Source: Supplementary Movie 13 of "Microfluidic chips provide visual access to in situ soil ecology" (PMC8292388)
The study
The authors put natural soil against the open side of transparent silicone (PDMS) and glass chips, or bury chips in the field, and watch what enters the artificial pores. They follow fungi, bacteria, protists, liquid and soil minerals.

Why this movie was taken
It is a time-resolved image sequence of one diamond-shaped widening, 140 µm wide and about 7 µm high, in a narrow channel of a chip left air-filled at the start (label "Air"). Lawn soil was placed at the entry in the laboratory. By its number this is Expt. 3, though Expt. 2 also had air-filled chips. In Expt. 3 the soil was watered weekly, waterlogged before day 28, then left to dry on days 29-36. Bright-field, no stain; grey levels are not a marker. The printed clock gives days, 8d to 41d in the usable frames. The length of the black scale bar is not stated for the movie; a similar image in the paper uses 10 µm.

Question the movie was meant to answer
How do the contents of one initially air-filled pore, both liquid and organisms, change over time?

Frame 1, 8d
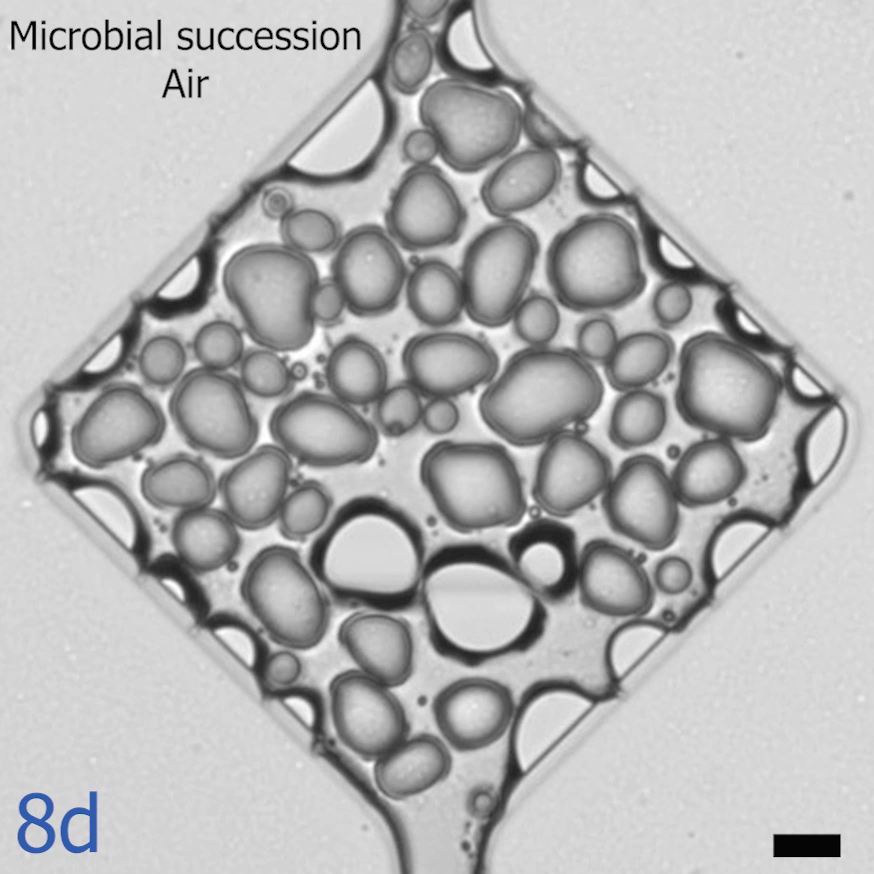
This is an artificial soil pore, a shallow chamber between glass and PDMS joined by narrow channels to living lawn soil. In soil, water and air share such spaces: fungal hyphae can cross air gaps, drawing on water carried from elsewhere in the mycelium, while bacteria and most active protists need liquid films to swim, feed and disperse. The experiment asks when this dry-started pore wets, which organisms arrive, and how watering, waterlogging and drying change access.

At day 8 the pore still appears to be mostly air-filled, but humid. Water has probably moved in as vapour from the moist soil and condensed: many separate, rounded but irregular droplets, shaded like lenses, seem to sit on one surface. Caps along the side walls and three flat, bright bodies with heavy dark edges probably span floor to ceiling, the edges being steep menisci. Air bubbles in a flooded pore are an alternative, but bubbles free to relax would be rounder than these apparently pinned shapes.

No hyphae or protists are recognisable. The small specks could be tiny droplets, particles or cells, so bacteria cannot be excluded. With liquid this disconnected, swimmers would have no continuous route from the soil.

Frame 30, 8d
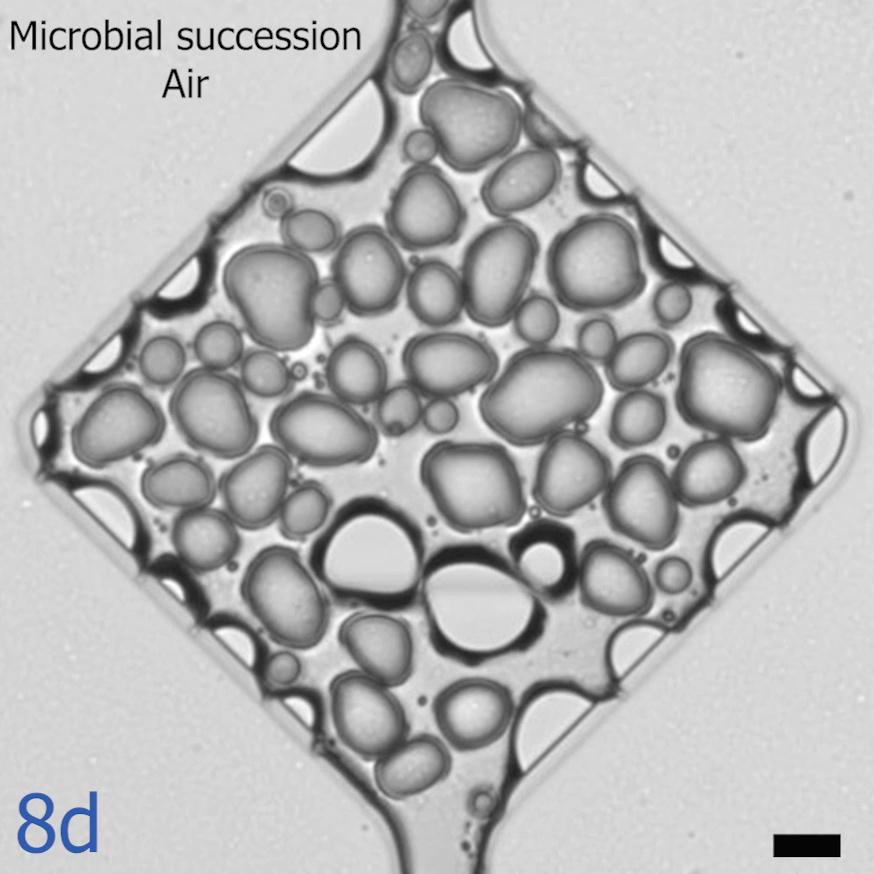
The pore is represented at day 8 by a single photograph held on screen, so this interval adds no time: it cannot show whether droplets grow, merge or dry, whether menisci creep, or whether anything swims. What it does record is the pore's water state, discontinuous liquid held on the surfaces and along the walls. Such a state can last. In another air-started pore from this study, comparable droplets coarsened from tiny condensate over the first week and still lay as separate bodies at day 22, so condensation alone need not join them into a path for swimmers.

No hypha or protist is recognisable. Faint specks lie inside some droplets, at the limit of what can be resolved. They could be bacteria, particles or smaller droplets, and a still cannot separate a resting cell from a swimming one. Any bacteria present would be confined to their own droplet until the water joins up.

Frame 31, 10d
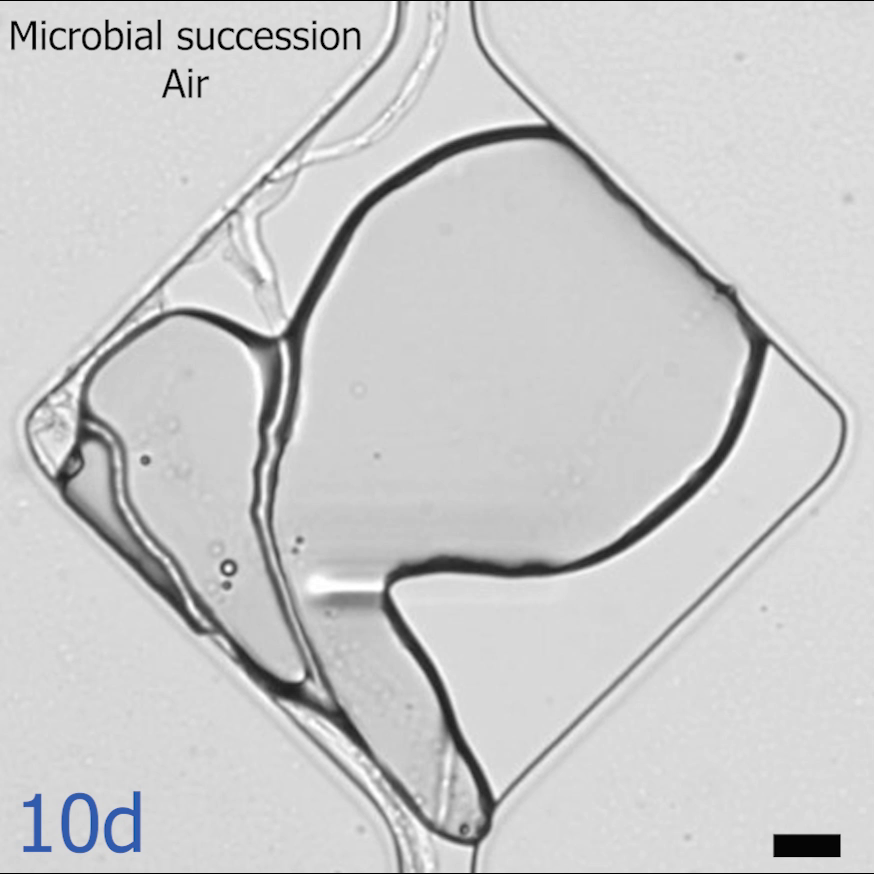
Between days 8 and 10 a filamentous organism, most likely a fungus, colonises the pore while its scattered water merges into connected bodies. Hyphae roughly 3 µm wide now lie in both channels, branch along one wall and form a small tangle in a side corner. The two-day gap hides their growth direction.

Broad liquid bodies, recognisable by the faint chamber walls inside them, flank two air pockets with heavy dark edges. The long hypha between these pockets is lined by menisci, as is a second strand nearer the wall, so water clings to both. Capillarity along hyphae could have helped join the droplets, but watering or continued condensation could equally have supplied the liquid, and I cannot tell whether hyphae or water came first.

The condensed droplets are nearly all gone, probably absorbed by the advancing liquid or evaporated toward it. In other systems, bacteria swim along such hyphal films; this route may now exist, but I recognise no bacteria or protists using it.

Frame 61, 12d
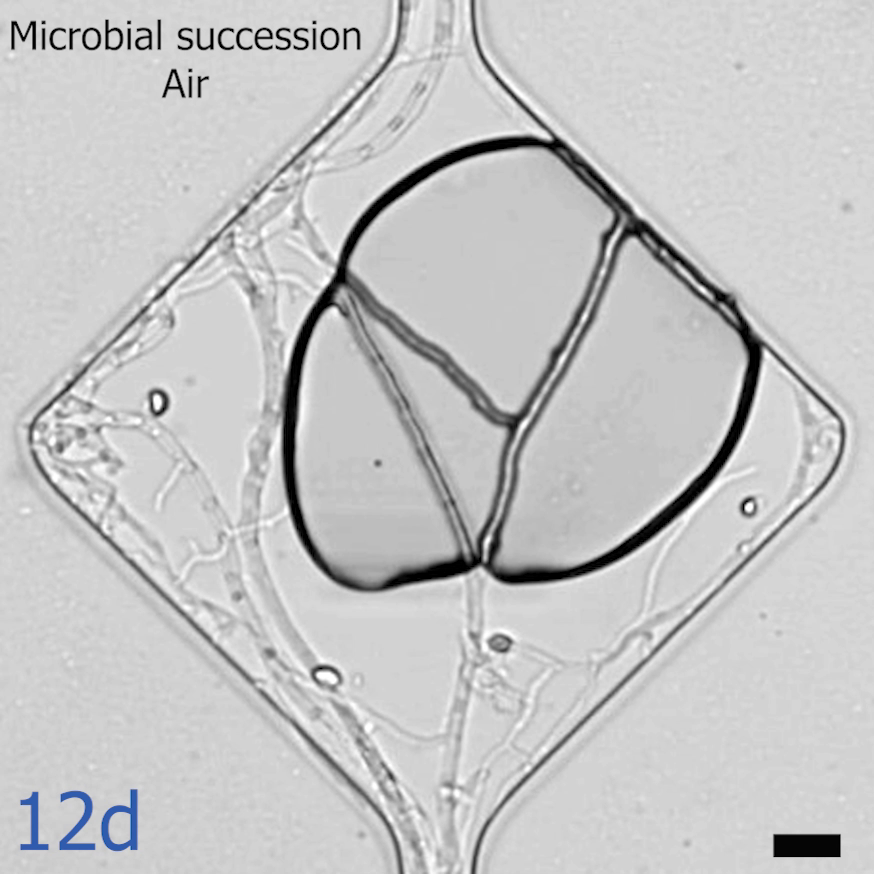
Between days 10 and 12 the fungus spreads through most of the pore while water closes around a single air pocket. The smaller pocket beside the wall has flooded and total air has shrunk by roughly 40%. The two hyphae that bordered that pocket appear to persist in place. Between them, about 14 µm in from the near-wall strand, a new hypha lies across the former air space and bears fine side branches. New filaments also occupy the previously empty wet side and lower channel, consistent with local branching to explore and absorb nutrients, although the thinnest could belong to another filamentous microbe. Dark inclusions inside wider hyphae may be vacuoles or other cell contents.

The fungus has also bridged the remaining air: at least three strands now cross a pocket whose same area was bare at day 10. Menisci line them and the pocket's edge is notched where they enter, so the hyphae probably pin the air-water boundary and may carry liquid films across it. Watering, condensation and air escaping through the gas-permeable PDMS could all have helped the pore fill.

Continuous liquid now appears to border both channels, potentially opening the pore to swimmers. The few small, oval, refractile bodies could be spores, cysts or trapped bubbles; no protist is identifiable.

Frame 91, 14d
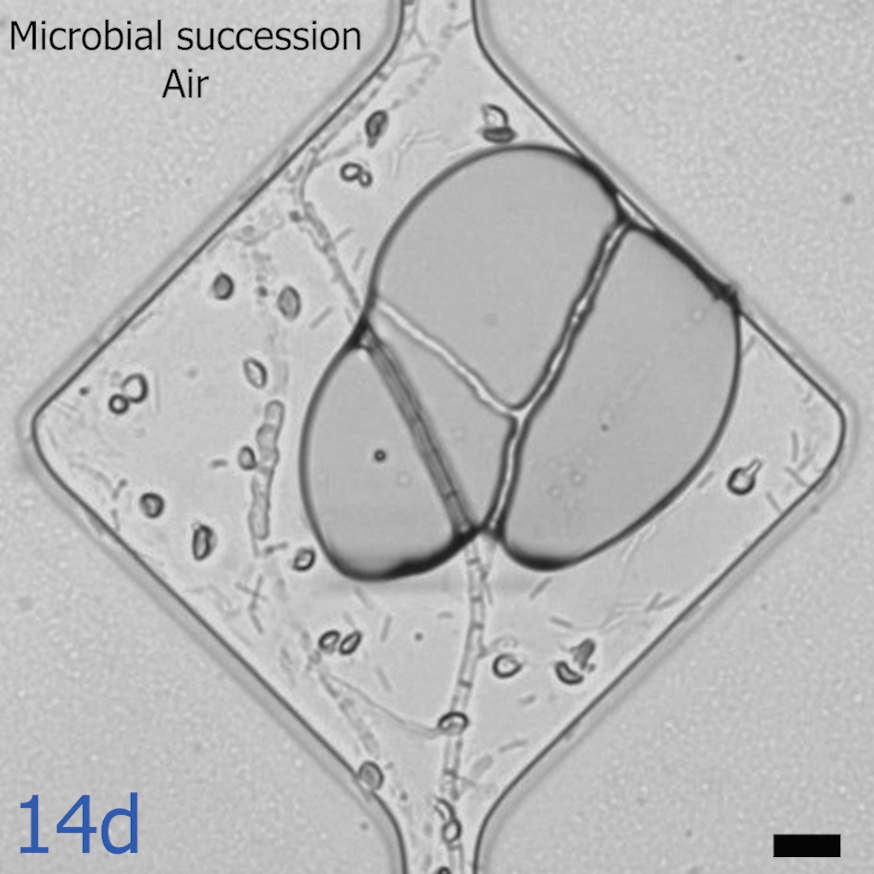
Between days 12 and 14 the pore passes from fungal colonisation to a mixed microbial community. Over these two days, much of the submerged mycelium has gone: the corner tangle, fine branches and most of the wide hypha have disappeared, leaving a short fragment and faint, broken remnants. Autolysis, microbial digestion or grazing could each explain this, and the gap hides which came first.

Rods about 3-4 µm long, most likely bacteria, are now scattered through the water, perhaps feeding on hyphal leakage and debris. With them are some twenty oval or teardrop-shaped bodies, roughly 4-5 µm, several paired, all in the water and none in the air. They are probably small protists such as bacteria-eating flagellates, which are abundant in grassland soils (PMC6579879). Yeasts, spores or cysts remain possible: no flagella are resolved, and a single image cannot show whether they swim or are settled.

The air pocket shrinks by about a tenth, and the strands crossing it persist. The surviving hypha below shows cross-walls, suggesting a septate fungus. Connected water has probably let swimmers in, but their arrival route went unrecorded.

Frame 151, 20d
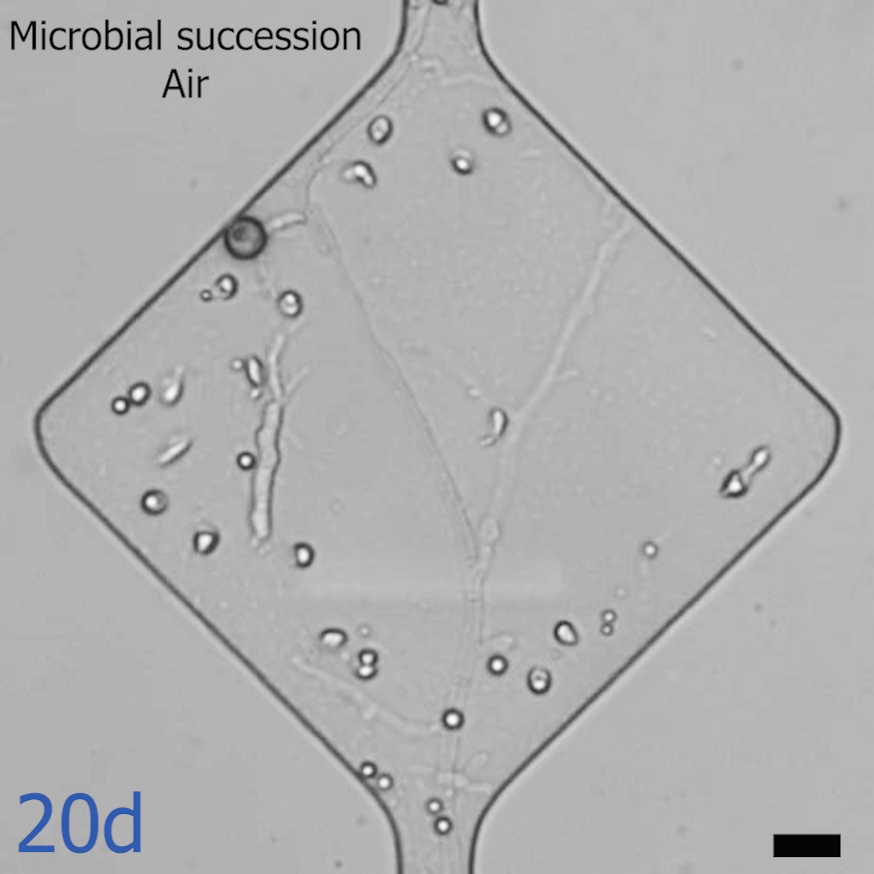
The pore floods completely and its community shifts from bacterial abundance toward persistent resting bodies and decaying fungus. By day 18 the air pocket has gone, so swimmers no longer face an air barrier. Nearly all the rods have gone too, through grazing, lysis or dispersal.

The oval bodies are mostly settled: 21 of 23 hold their places within about 2 µm from day 14 to day 18, and 28 of 31 from day 18 to day 20, while more become small, refractile spheres. They are probably protists encysting as prey runs out, though yeasts or spores remain possible. A few teardrop or curved cells appear in new places by day 20 and may still be active.

The septate hypha outlasts flooding but fades to a thin outline by day 20, suggesting emptying or digestion, although focus also changed. The other strands that had crossed the air are already faint by day 18, partly because water hides walls that menisci had outlined. The pale oval at a side-branch tip on day 18 is replaced by a dark, 7-8 µm sphere, still joined to the branch, perhaps a fungal resting spore; a cyst or a trapped bubble is also possible.

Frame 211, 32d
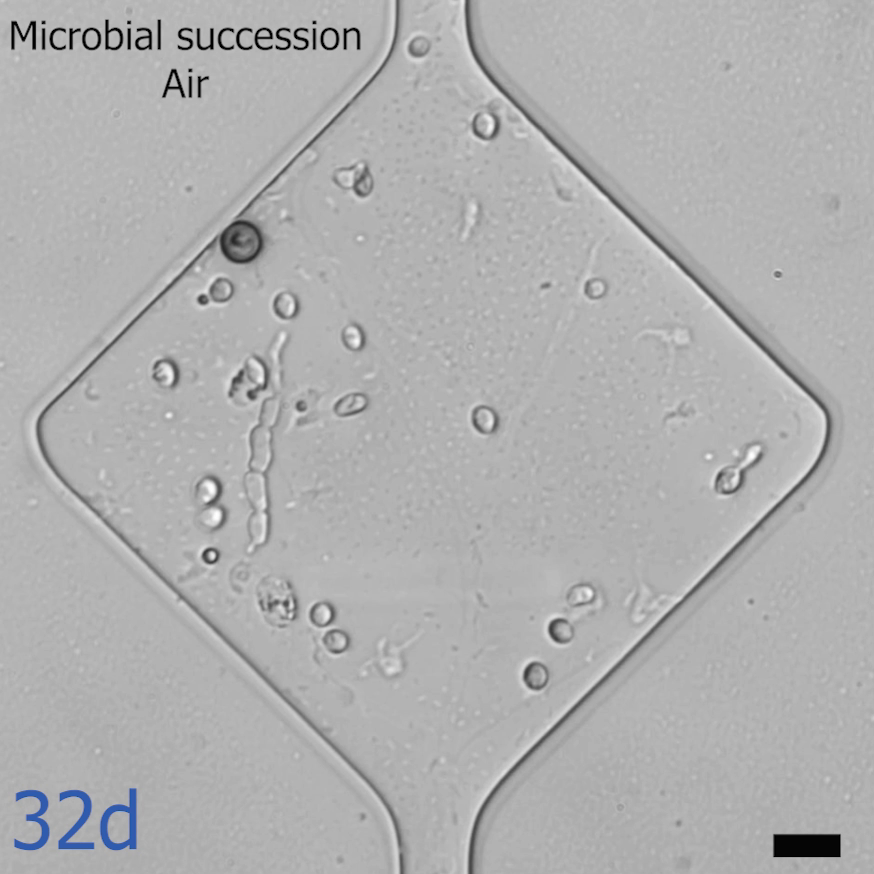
The flooded pore keeps turning over: its mycelium fades to faint traces while bacteria and a more varied set of probable protists occupy the water. Most long hyphae are no longer visible at day 28, but weak lines remain along one former hypha at days 28 and 32, so thin walls or residue may outlast the cell contents, hard to see in water and out of focus. The short septate fragment persists, its barrel-shaped compartments now distinct, perhaps because thick walls resist digestion.

Granular ovals, about 7-9 µm, appear by day 28. By day 32, thin, irregular cells with pointed projections join them, probably amoebae or amoeboid flagellates such as cercomonads. Fine specks, probably small bacteria, fill much of the water above the ridge-like chip feature and are sparser toward the lower channel; sharper focus makes them easier to see.

Fewer than half of the presumed cysts keep their places from day 20 to day 28. All those by the lower channel and several others vanish through excystment, predation or flow during waterlogging, and new bodies appear elsewhere. The dark sphere persists with internal structure, making a trapped bubble less likely. Three days into drying, no air has entered, so swimmers still have continuous water.

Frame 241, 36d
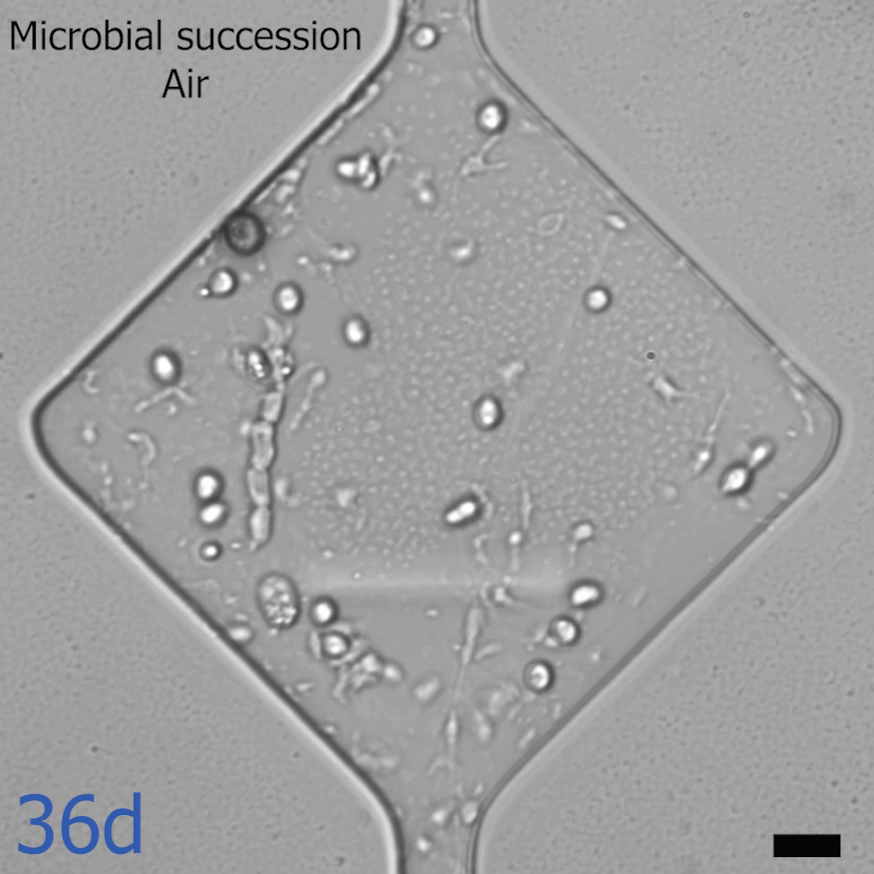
The pore's probable protists multiply or gather in strength between days 32 and 36. Thin, irregular cells with pointed or branched projections, few before, now lie along the walls, around the septate fragment and especially toward the lower channel, where some spindle-shaped cells line up along the track of the old lower hypha. Their changed shapes and positions suit amoebae or cercomonad-like flagellates moving on surfaces. Local division, excystment and arrival through the channels could all contribute, and the four-day gap hides their shares.

The fine specks look denser in the pore's centre and remain sparse toward the lower channel, where many amoeboid cells lie. If these are attached bacteria, grazing may help keep that side clear, but it was already sparse at day 32, when few amoeboid cells were there, so they may not have made the pattern. Altered focus, which also makes the cysts look brighter, could exaggerate the change.

Most presumed cysts, one large granular oval and the dark sphere keep their places, suggesting dormancy or death. One oval beside the fragment disappears, and a paired body of similar length sits nearer the pore's centre; it could be the same cell moved. As drying ends, no air-water meniscus is visible, so this pore still seems to be a wet refuge.

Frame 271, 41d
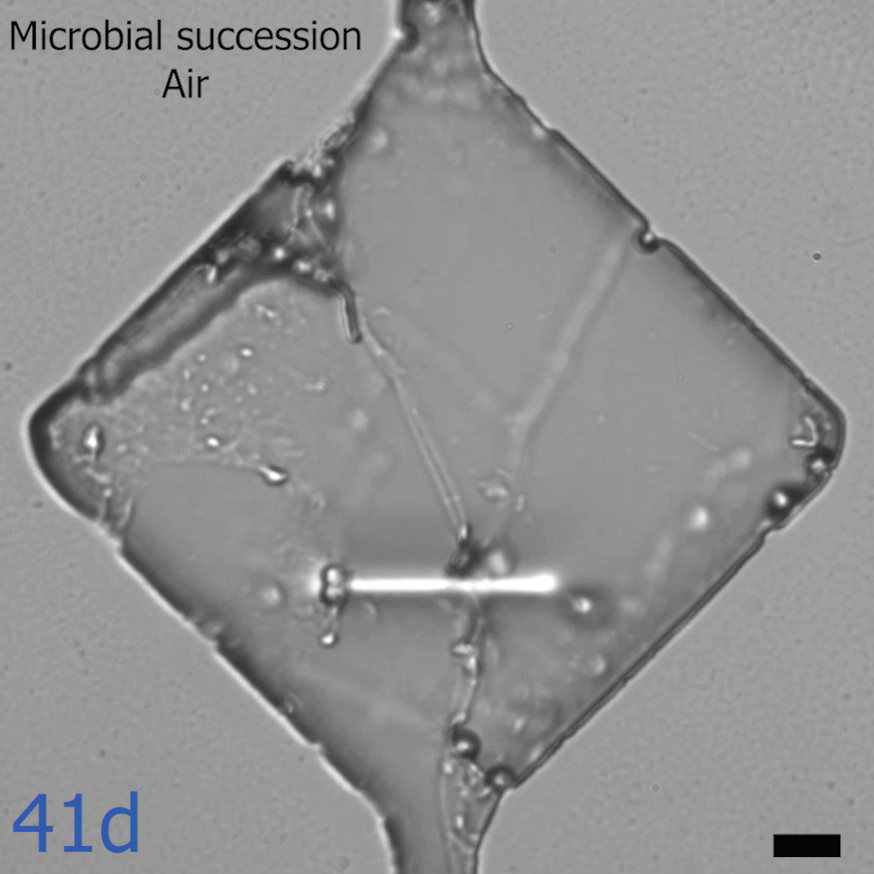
Between days 36 and 41 the pore loses most of its free water, and its aquatic community collapses into scattered remnants. Dark, stepped menisci now line the walls, so air has probably entered and left water in corners, against debris and in thin films. The ridge-like chip feature near the centre refracts strongly, as it did at day 10 where it lay in air and not where it lay under water. Drying probably caught up with this pore late, and the five-day gap hides when air broke through.

The septate fragment, dark sphere and nearly all presumed cysts have left their positions, and the amoeboid cells and bacterial lawn are unrecognisable across most of the pore. Retreating menisci probably swept cells and debris into the clumps by the walls. A granular film with small bright bodies remains in one side corner, possibly a last moist habitat; whether its cells survive is unclear.

The fungus's old layout stands out again. Strands cross the centre along both main hyphae that spanned the air at days 12-14, with fainter lines along their thin connecting strand and along the lower hypha. The match favours surviving walls or dried residue that air makes visible over new growth, though regrowth along the old tracks is not excluded. The wet refuge lasted through day 36 but proved temporary.

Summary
Water connectivity, fungal growth and probably feeding relations together shape who occupies this pore. At day 8, mostly isolated droplets offered swimmers no continuous route. By day 10, hyphae, most likely fungal, had entered and the liquid had merged into larger bodies; which came first is unrecorded. By day 12 the mycelium had spread and bridged the remaining air. Much of its submerged part disappeared by day 14, as probable bacterial rods and oval bodies, perhaps settled flagellates, appeared in the water.

The last air had gone by day 18, and so had most rods, through grazing, lysis or dispersal. Nearly all ovals stayed put from day 14 to day 18 and many rounded up, probably as cysts, though spores or yeasts remain possible; fewer than half kept their places to day 28. Large granular cells appeared by day 28, and irregular, probably amoeboid cells by day 32, increasing by day 36 among specks that may be bacteria. Free water lasted through day 36, but by day 41 drying had left wall films, clumped remnants and strands along the old hyphal tracks.

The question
The movie answers this partly. It consists of ten single photographs, so it shows states, never movement. The liquid sequence is fairly clear: scattered droplets (day 8), merged water around air (days 10-14), full flooding (days 18-36), then extensive drying (day 41). Hyphae came first among recognisable organisms (day 10), with rods and ovals by day 14 and larger, more varied probable protists at days 28-36. Small cells could have been missed earlier. Gaps of days hide arrivals, feeding and the drying front, and species are unidentified. Filling preceded the recorded waterlogging, so that event was not needed. Nor were local hyphae: another air-started pore photographed on the same days filled by day 12 with no hypha in view, stayed wet to day 36 and was dry by day 41. The water history was thus probably set mainly by the chip's wetting and drying, while the residents differed: that pore later held nematodes. Hyphae may still have shaped the water here.

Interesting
First, day-41 strands retrace both main hyphae that crossed air at day 14, and their thin connecting strand. Faint lines along one of them at days 28 and 32 suggest that walls or residue survived flooding almost unseen. I am confident of the match, less of the material. Chitin staining and Raman spectroscopy could distinguish walls, residue and regrowth.

Second, by day 14 hyphae crossing air persisted while many submerged ones vanished. Air may shield hyphae from bacteria and grazers, or these hyphae may simply be younger or sturdier. But in another fungus-filled pore of the series many hyphae stayed visible under water to day 36, so submergence alone does not destroy them. Confidence is low; hold air pockets open in replicate chips, with and without bacteria, and time hyphal loss.

Third, a septate fragment stayed in place from day 14 to day 36, its compartments becoming barrel-shaped. It could be a resistant, spore-like segment or an empty wall. I am confident of persistence, unsure of viability. Vital dyes and rewetting with fresh nutrients would test for living contents and regrowth.

